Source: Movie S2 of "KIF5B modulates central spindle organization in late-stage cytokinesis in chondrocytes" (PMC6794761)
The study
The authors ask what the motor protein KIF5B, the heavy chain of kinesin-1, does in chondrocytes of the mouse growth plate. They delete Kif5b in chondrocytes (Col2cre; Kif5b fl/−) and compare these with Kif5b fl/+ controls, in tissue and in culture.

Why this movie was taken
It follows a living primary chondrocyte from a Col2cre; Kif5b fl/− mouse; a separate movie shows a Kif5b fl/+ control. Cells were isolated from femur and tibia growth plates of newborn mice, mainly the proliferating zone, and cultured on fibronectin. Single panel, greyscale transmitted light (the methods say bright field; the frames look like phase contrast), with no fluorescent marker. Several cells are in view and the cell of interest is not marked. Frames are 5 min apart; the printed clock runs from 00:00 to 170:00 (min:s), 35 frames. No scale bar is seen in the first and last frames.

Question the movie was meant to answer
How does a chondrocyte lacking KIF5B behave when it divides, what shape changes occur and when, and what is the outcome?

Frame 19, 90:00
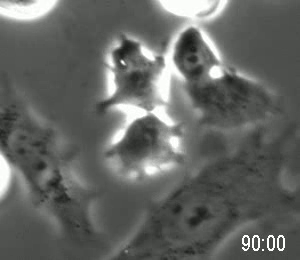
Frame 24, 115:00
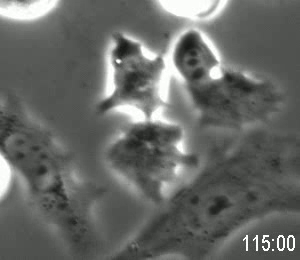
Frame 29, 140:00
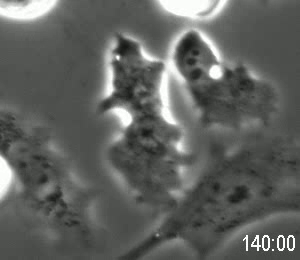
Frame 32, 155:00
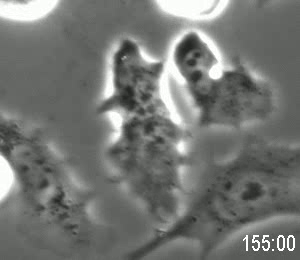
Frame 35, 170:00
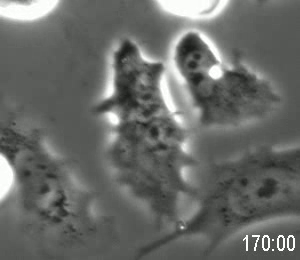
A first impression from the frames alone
A narrow link reopens into a broad, granular band about 90–140 minutes after furrowing. Seen: the link is a thin neck at 115:00. It thickens by 120:00–125:00, carries granular cytoplasm across by 130:00 and is a broad shared base by 170:00. Inference: a deeply ingressed furrow may regress late, after both halves are flat, because the bridge is poorly stabilised or not cut. That differs from an early failure of ring constriction. A pale zone with a darker rim stays across the old waist from 155:00 to 170:00, so two overlapping or adjoining daughters remain possible.

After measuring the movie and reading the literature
Nearly divided cell halves appear to rejoin
In one film, a mouse cartilage cell lacking the motor protein KIF5B pinches almost in two, stays joined by a thin neck for about 100 minutes, and then the neck widens and the halves seem to merge, as the authors already report for this same cell.

Three tests that fusion needs cannot be run here: exchange of cytoplasm, a membrane label across the waist, and a count of nuclei. The movie has no marker. What follows concerns one cell.

The observation holds for that cell. Its furrow is clear by 25:00 and it is two-lobed by 30:00. A thin neck remains while both halves flatten. The bright barrier between the halves is about 100 grey levels above background at 115:00 and 61 at 125:00, then falls to background at 130:00. The gap between the flanking halos widens from 6 to 49 pixels by 170:00. A second version of the barrier measure agrees. Drift is at most 0.4 pixel. The opening comes about 100-105 minutes after furrowing.

The inference, late regression of a completed furrow, is likeliest but unproved. The control chondrocyte's daughters spread apart with clear separate nuclei and later only touch again. Yet its halo gap also widens and its barrier also falls, to 9-35. These measures therefore do not tell merging from renewed contact. Nor did I find the contents of the two halves converging. The lower half shows a straight, free-looking edge at 115:00-125:00, and a faint pale line returns near it from 155:00. A test for a continuous bright line finds the obvious gap at 115:00-125:00 but only a marginal, broken line late. Against mere contact, the waist at 130:00-140:00 is a smooth-sided granular neck with no visible line. I put regression at about 68% and re-contact or overlap at about 29%.

One of one other KIF5B-deficient movies, a knockdown cell of a different type, also ends in one outline, though it is dim and its focus shifts. None of one assessable control merges; the other control's outline is too faint to judge.

The source paper already reports the event. Fig. 2d 'cell A' is this movie, rotated, with arrows at the waist at 135', 150' and 170'. The text gives 5.2% of mutant divisions fusing back during abscission against 0.78% of controls, after normal furrowing. The proposed cause, weak midbody microtubules, rests on the paper's staining and electron micrographs and is not tested by this movie. Late regression giving binucleate cells is also known in detached fibroblasts.

The finding is real and is the paper's own published phenotype. All that is left as new is the time course of the neck and a modest doubt about how complete this one fusion was.

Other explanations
(1) Daughters separated, or still joined by a fine bridge, that touch, overlap or adhere again along their edges. For: the lower half has a straight, free-looking edge at 115-125 min and a faint pale line returns near it at 155-170 min; the control daughters re-touch after spreading, and both halo gap and barrier change there as they would in fusion. Against: at 130-140 min the waist is a smooth-sided granular neck with no line; the barrier reaches -3 to 3 here but stays at 9-35 in the control, a small difference in one cell each; the authors scored fusion. About 29%. (2) Optical effect only, from flattening, focus or display brightness. For: halos fade as cells flatten and brightness varies. Against: drift is at most 0.4 px and the outline at the waist itself changes shape. About 3%. (3) Early ring failure: excluded for this cell by the two-lobed stage at 30 min and the lasting narrow neck.

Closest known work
Nearest, opened: PMC6794761 (source). Same cell, event, timing and interpretation. It gives no neck width and does not discuss the faint line. What remains as new is only the neck time course and the doubt about how complete this fusion is. PMC6702736 (opened, passages): late furrow regression after bridge formation makes binucleate human fibroblasts when septins reorganise; same kind of event, different cell and trigger (detachment and re-adhesion). PMC4821246 (opened, but the search words were not found): citron kinase/Aurora B and midbody structure; used only as context. PMC5192180 (abstract only): abscission checkpoint failure gives incomplete abscission and binucleate cells. Profilin-1-deficient chondrocytes failing abscission are known here only through the source's discussion; the original was not found.

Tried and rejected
Neck width at background+40 was noisy and caught bright granules late in the movie; replaced by the barrier and the background+70 gap. A multi-angle gap search on the control gave 1-2 px throughout and was discarded. The background+70 gap in the control rises from 0 at 75 min to 5, 10, 26 and then about 95-100 px as its halos fade and rows run into background. The corridor barrier in the control falls to 9-35. Neither measure separates fusion from re-contact. Clump centroids of the two halves moved about 3-6 px with no steady approach (upper 87 to 93 to 90, lower 135 to 133), so convergence of nuclei, hinted at in the kymographs, is not claimed. The continuous-line test finds the known gap at 115-125 min but only a marginal line after 155 min.

